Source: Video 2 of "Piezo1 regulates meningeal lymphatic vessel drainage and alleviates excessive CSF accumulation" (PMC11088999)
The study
The authors study Piezo1, a mechanically activated cation channel, in lymphatic vessels and in the drainage of cerebrospinal fluid in mice. They use genetic changes to Piezo1 and Yoda1, a small-molecule Piezo1 agonist. Part of the work tests isolated collecting lymphatic vessels outside the body.

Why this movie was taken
It is the second of six videos of one vessel, a collecting lymphatic from mouse flank skin that connects the axillary and inguinal lymph nodes. The vessel was excised, cleaned, tied onto two glass micropipettes and held at 3 cmH2O. Video 1 shows it in Krebs buffer alone; this one starts right after superfusion with Krebs buffer containing 2 µM Yoda1. Later videos show a later Yoda1 time point and the nitric oxide synthase inhibitor L-NAME. Single transmitted-light view, greyscale, no fluorescent marker. The methods give 37 °C and a 30 Hz camera; mouse genotype, scale and this clip's real duration are not given.

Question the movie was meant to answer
What do the vessel's diameter and contractile activity do immediately after Yoda1 is added?

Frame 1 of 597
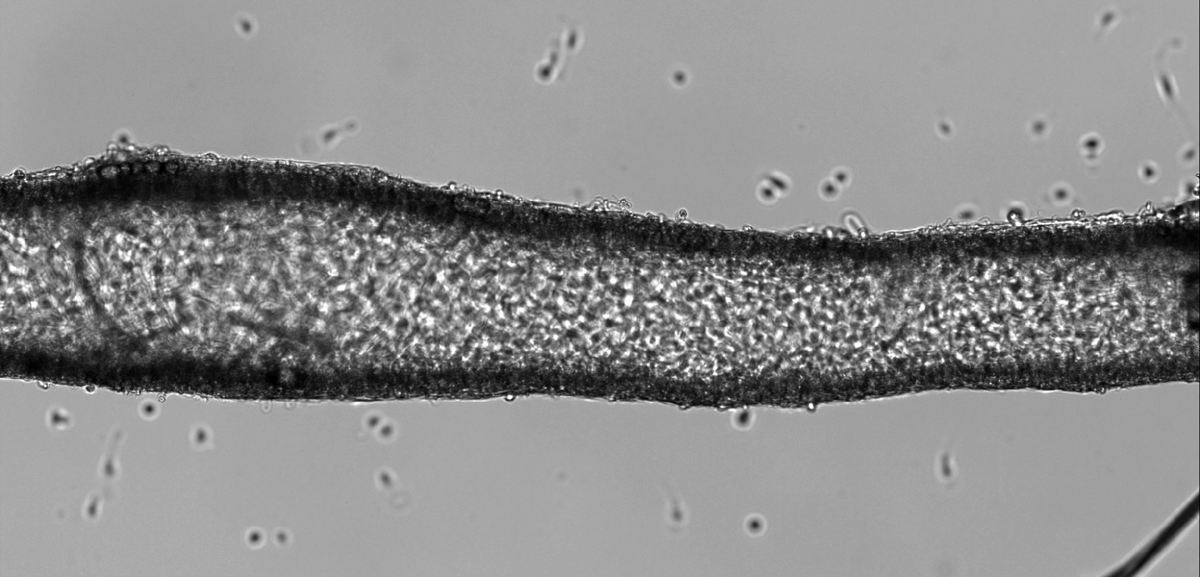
This collecting lymphatic is a self-pacing pump: a tube of lymphatic muscle around a thin endothelium, split by one-way valves into short chambers. In such vessels, muscle cells fire spontaneous action potentials that spread through gap junctions. Calcium enters through L-type channels with each one, and the segment twitches and then refills. Stretch from pressure sets the pacing, while endothelial nitric oxide relaxes the muscle, lowering tone and weakening or slowing the beat.

Yoda1 favours the open state of Piezo1, so it can mimic mechanical stimulation with pressure held at 3 cmH2O. If endothelial Piezo1 dominates, calcium entry could drive nitric oxide release and dilation; if muscle Piezo1 dominates, depolarisation could raise tone or rate. The later L-NAME videos suggest the authors are testing the nitric oxide route.

Here the vessel is pressurised and open, its two walls seen edge-on as dark bands along a wide lumen. It is widest at one end, where curved lines cross the lumen, probably valve leaflets or their attachment in a valve sinus, and it narrows gently beyond. No segment is sharply pinched, so the muscle is not in a strong local contraction, but one frame cannot separate diastole from partial contraction or reveal resting tone.

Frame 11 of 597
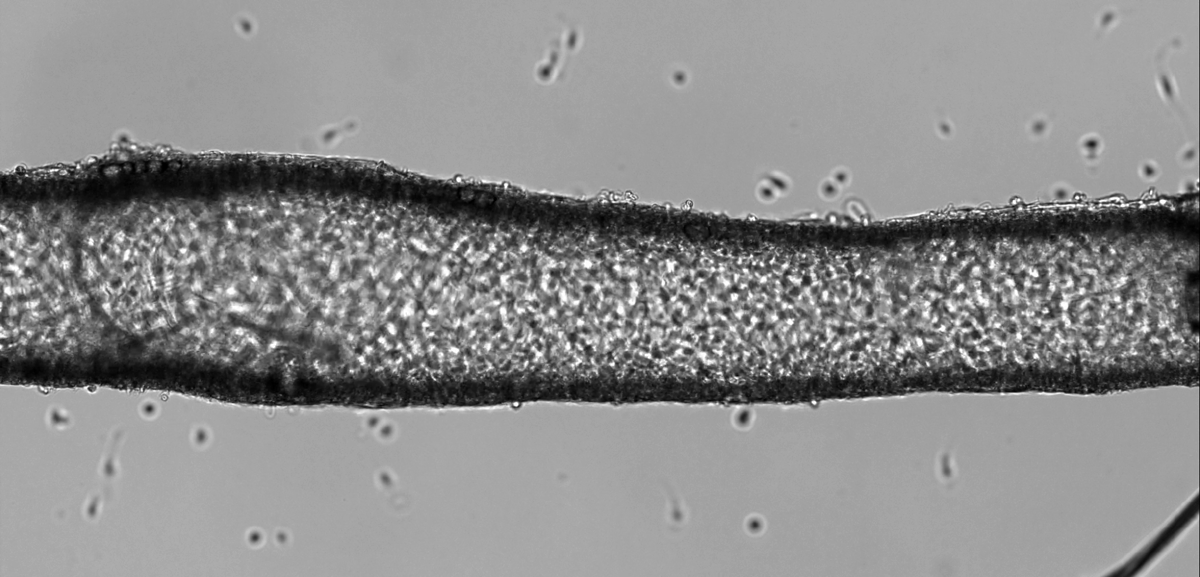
The lymphatic muscle finishes a contraction and then relaxes, so the vessel refills. Both walls first edge inward by a few percent, near frames 3 to 4. They then move apart and almost stop by frame 8, leaving the wide region beside the probable valve sinus about a tenth wider than at its narrowest. The far chamber also widens, with less change at the waist between them, and a wavy stretch of wall smooths out. Frame 1 therefore caught a partly contracted vessel.

In such muscle, repolarisation closes L-type channels and calcium falls, so cross-bridges detach and the held pressure re-expands the tube. That probably explains the widening along the whole segment. A Yoda1-driven, nitric oxide-mediated dilation could add to it, but the preceding inward movement points to an ordinary beat. The pump is still contracting at the start of Yoda1 exposure; whether tone has fallen needs comparison across successive diastoles.

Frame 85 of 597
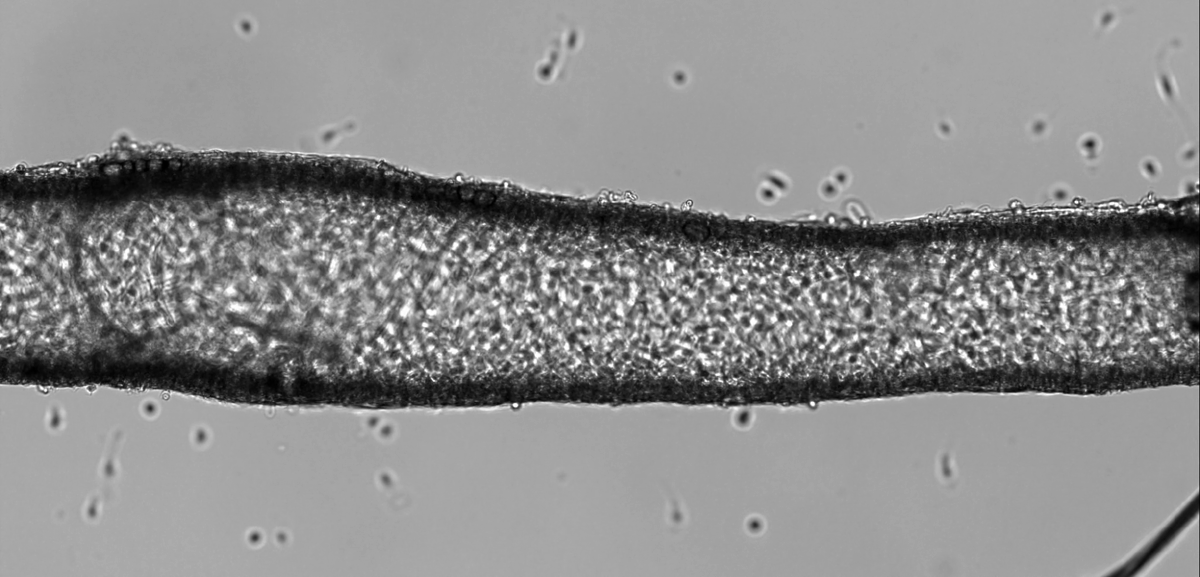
The lymphatic muscle is beating in a steady run. After the opening refill, contractions begin near frames 18, 38 and 60, and by frame 85 the far chamber is starting to narrow again while the valve sinus region is still at rest. Each completed twitch narrows the far chamber by about 11 percent and the sinus region by about 6 percent, bends the wall opposite the waist, and refills fully. That return supports the earlier reading of twitch and refill.

The intervals are about 20, 22 and 25 frames, with a short flat diastole between beats. In Krebs alone this vessel beats every 13 frames or so (11 to 15) and hardly rests. If frames are spaced alike in the two clips, the pacemaker is already slower in Yoda1. The relaxed far chamber is also about 7 percent wider than in Krebs, and the sinus region 2 to 3 percent. Longer filling time may contribute, but the contracted far chamber is wider too, so the muscle has probably lost some tone.

Slower pacing with a wider tube is what endothelial nitric oxide would produce, though nothing here reports it. The far chamber shortens about two frames before the sinus region in each beat, so excitation probably arrives from that end.

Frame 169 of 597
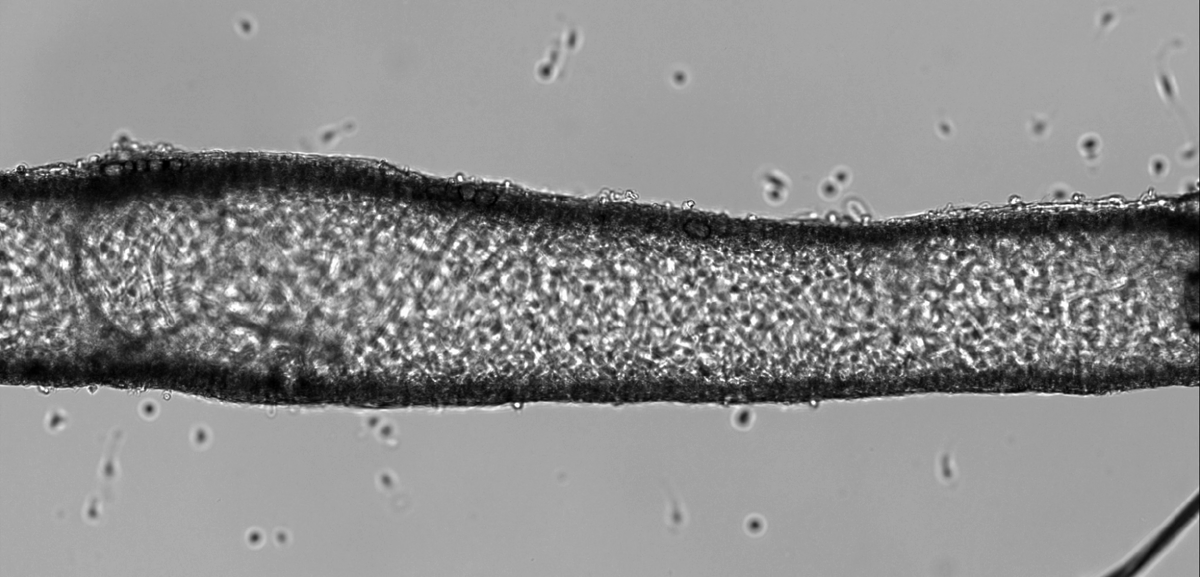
The lymphatic muscle completes the beat that was starting at frame 85 and then falls silent. The far chamber is narrowest at about frame 90 and the valve sinus region at about 93, and both are nearly refilled by frame 100. From there to about frame 168 the walls hold their diastolic width and the wavy stretch does not return. This rest of nearly 70 frames follows four intervals of only about 20 to 25 frames, so a fairly regular run gives way to a pause.

The last beat before the pause was as large as the earlier ones, so the pacemaker stopped without a fading twitch. During the rest the far chamber widens by only about half a percent. Both point to an action on pacing more than on contraction. This fits Piezo1-driven endothelial nitric oxide. In guinea-pig lymphatics, nitric oxide slows the pump through cGMP and KATP channels, whereas in mouse lymphatics large-conductance calcium-activated potassium channels have been implicated instead (both cited in PMC11384908). Muscle Piezo1 driving sustained contraction fits poorly, since the tube is not narrowed. The even rhythm in Krebs makes spontaneous irregularity a weaker explanation, but a disturbance from the solution change remains possible.

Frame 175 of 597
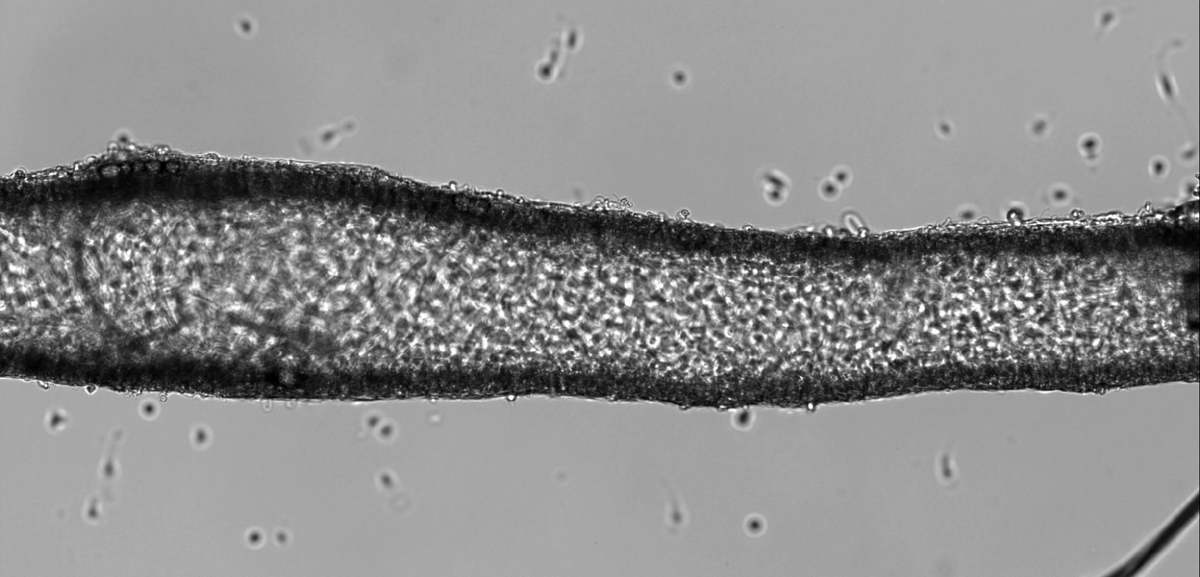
The lymphatic muscle fires again, about 85 frames after its last beat. The far chamber narrows by about 11 percent, mainly as one wall moves inward, while the wide region beside the probable valve sinus has so far narrowed by about half that, from both sides. The wall opposite the waist turns wavy again, as in the earlier beats. Most of the far chamber's shortening comes between frames 169 and 174 and it is near its contracted width by 175, while the sinus region is still closing in.

The far chamber leads the sinus region by one to two frames, much as in the opening run. That order is expected if an action potential starts toward that end and spreads through gap junctions, opening L-type channels along the way. The pacemaker and contractile machinery therefore still work in Yoda1, and the twitch is as large as those of the opening run, so force is not clearly weakened. The long silence was a pause in pacing, not a failure of the muscle to contract. Nitric oxide could hold the muscle below threshold for that long, but a single recovery beat cannot show it.

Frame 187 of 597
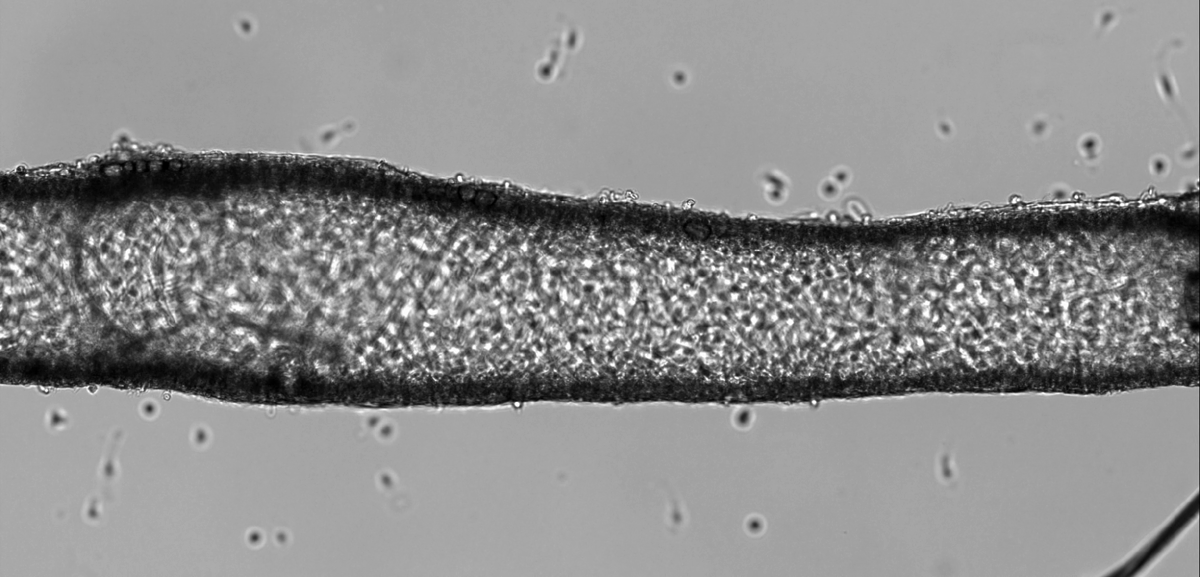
The lymphatic muscle relaxes and the vessel refills, completing the beat that began near frame 170. The segment stays contracted through about frame 177, then re-expands mostly by frame 183 and barely changes to frame 187. The far chamber regains about a tenth of its diameter as one wall moves outward, while the region beside the probable valve sinus widens by a little over half as much. The wall opposite the waist loses its waviness, as it did after earlier twitches.

The pause before re-expansion probably reflects the action potential plateau keeping L-type channels open. Repolarisation and calcium removal would then let cross-bridges detach, so the held pressure distends the wall. The brief, complete relaxation argues against Yoda1 holding the muscle in sustained contraction, but a normal refill cannot show whether nitric oxide is helping. From first movement to near-complete refill the twitch takes about 15 frames, close to the opening beats, so the long rest before it changed the timing of the beat but hardly its course.

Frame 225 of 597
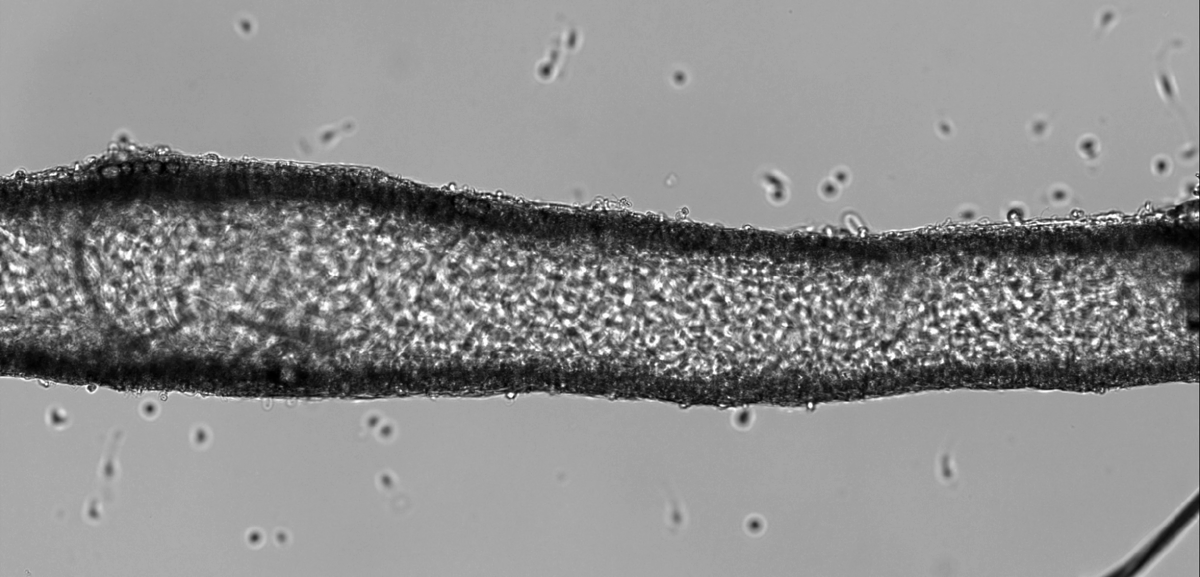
The lymphatic muscle rests for a full diastole and then fires again. The vessel holds the same relaxed width from frame 187 to about 217, apart from the last half percent of refill, with no beat between. At frame 219 the far chamber's wall next to the waist has begun to move while the valve sinus region is still at rest, so excitation again seems to arrive from that end, as in the earlier beats. By frame 225 the far chamber is about a tenth narrower, the sinus region somewhat less, and the wall opposite the waist is wavy.

This beat starts about 50 frames after the last, against 20 to 25 in the opening run and 85 across the pause. The pacemaker is therefore firing at long, variable intervals, with twitch size and diastolic width almost unchanged. Endothelial nitric oxide slowing diastolic depolarisation would fit. Unevenness alone is a weaker explanation, because this vessel keeps an even and much faster rhythm in Krebs, though one vessel cannot rule out a handling effect.

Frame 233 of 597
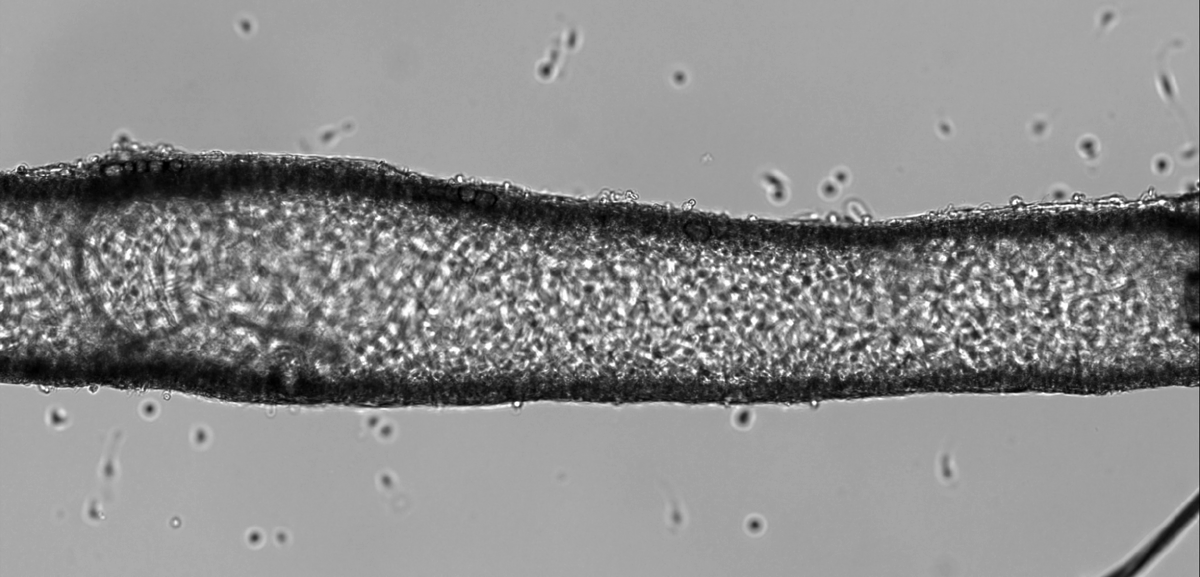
The lymphatic muscle relaxes and the vessel refills, ending the beat that began near frame 219. The segment holds its contracted width through frame 226, re-expands mostly between frames 227 and 231, and slows by frames 232 to 233. The far chamber regains about a tenth of its diameter, mainly through one wall, and the valve sinus region a little over half as much. The wall opposite the waist straightens as the neighbouring sinus wall moves outward. That waviness is therefore probably a passive bend from uneven shortening along the tube.

From first movement to refill, this twitch lasts about 14 frames, close to the previous one. Calcium removal and cross-bridge detachment thus run at much the same speed, and the variable cycle comes from the length of diastole rather than a changed beat. If Yoda1 is acting through nitric oxide, its effect within this clip is on pacing rather than relaxation speed.

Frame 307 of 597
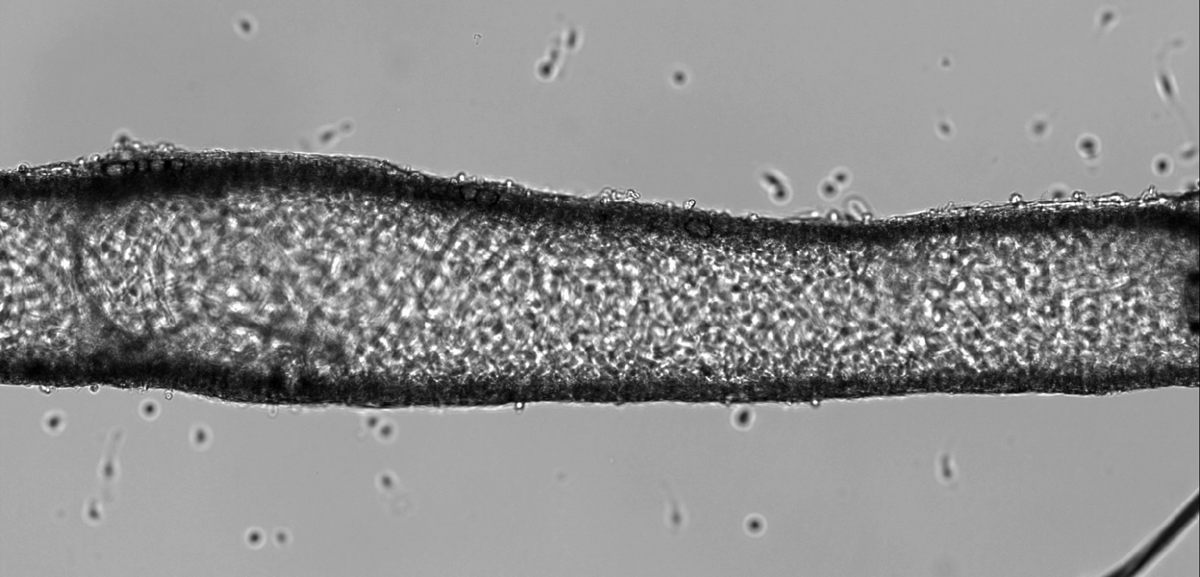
The lymphatic muscle stays in diastole from the end of the last refill to frame 307, a rest slightly longer than the silence before frame 170. After a final outward creep of about one percent by frame 245, both walls hold nearly still and the wavy bend does not return. No beat interrupts this rest. At least 88 frames have passed since the beat began near frame 219, against about 50 before it, so the pacemaker has fallen back into a long pause.

In mouse lymphatic muscle, the slow depolarisation to threshold that sets the rate depends on calcium release through IP3R1 and on ANO1 chloride channels [PMC10473772]. Endothelial nitric oxide, if Yoda1 has raised it, could damp that drive. The far chamber gains only about 0.3 percent more in diameter over the pause. The vessel was already wider than in Krebs from the start, so the muscle may have little tone left to lose. A disturbance from the solution change remains possible for the pacing.

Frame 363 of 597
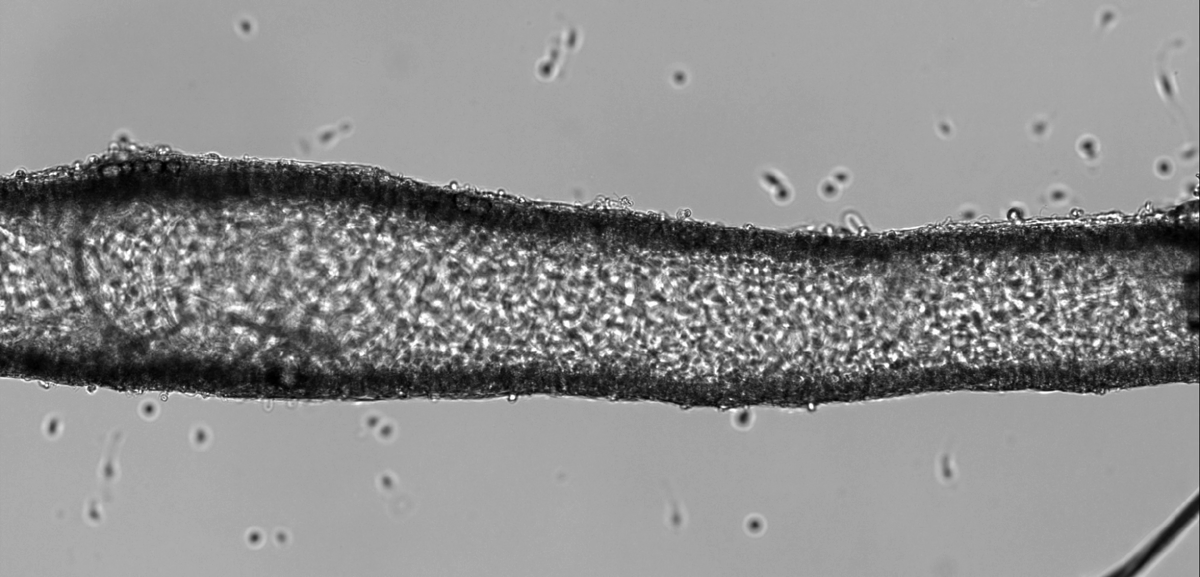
The lymphatic muscle rests through a long diastole and then fires. Both walls hold their relaxed width to about frame 356, and no beat is hidden in the rest. By frame 363 the far chamber is about a tenth narrower, mainly through one wall, the valve sinus region has narrowed about half as much, and the wavy bend is back. The far chamber shortened about a frame before the sinus region, which is still closing in.

About 140 frames separate this beat from the one near frame 219, the longest interval so far. The sequence of roughly 20, 22, 25, 85, 50 and 140 frames runs from a steady opening run into long, uneven pauses. Pacemaker cells may be reaching threshold erratically, perhaps because Yoda1-driven nitric oxide damps store calcium release and ANO1 current. In Krebs the same vessel beats evenly, so this unevenness is not its baseline habit. The beat after the longest rest is about as large as the others, so the muscle remains ready to contract and what is missing is the trigger.

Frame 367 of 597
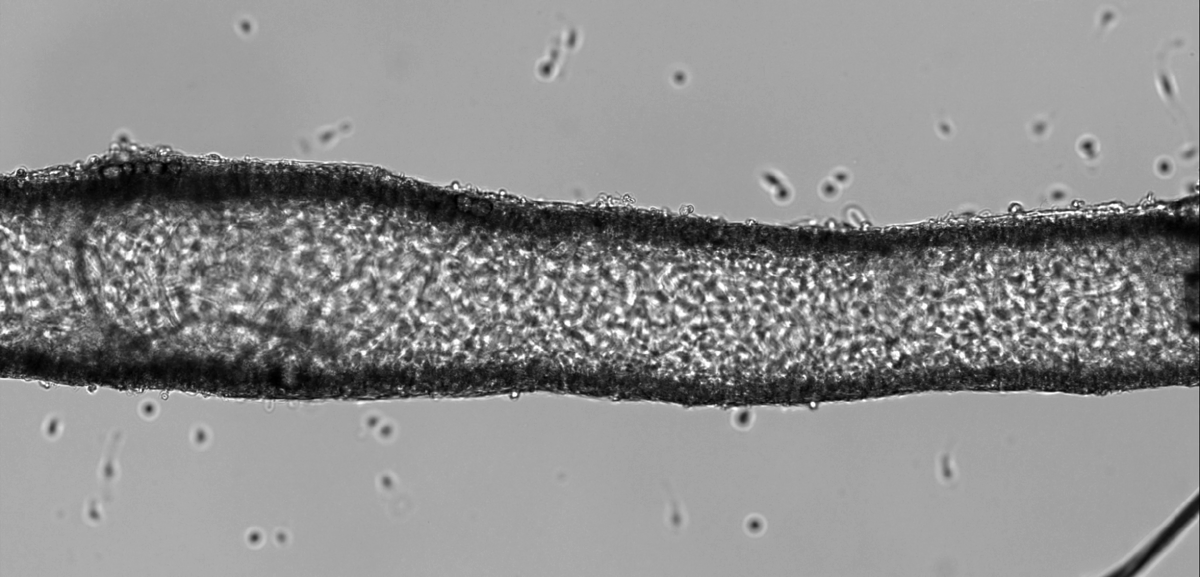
The lymphatic muscle comes off the peak of its twitch, and refilling begins at the far chamber. The chamber holds its contracted width through about frame 364, then one wall moves outward quickly while the opposite wall hardly moves, so that by frame 367 it has recovered nearly half of the width it lost. The valve sinus region has barely begun to re-expand, and the wavy bend opposite the waist is still there. The shortening at frame 363 was therefore already near its peak.

Relaxation starting at the far end agrees with the order of shortening in this and earlier beats: muscle cells that fire first would also repolarise and clear calcium first. Regional differences in stiffness or plateau length could give the same order. Contraction again gives way to refilling within several frames, as in earlier beats, so Yoda1 still shows no sign of holding the muscle contracted. Whether the previous diastolic width returns is not yet visible.

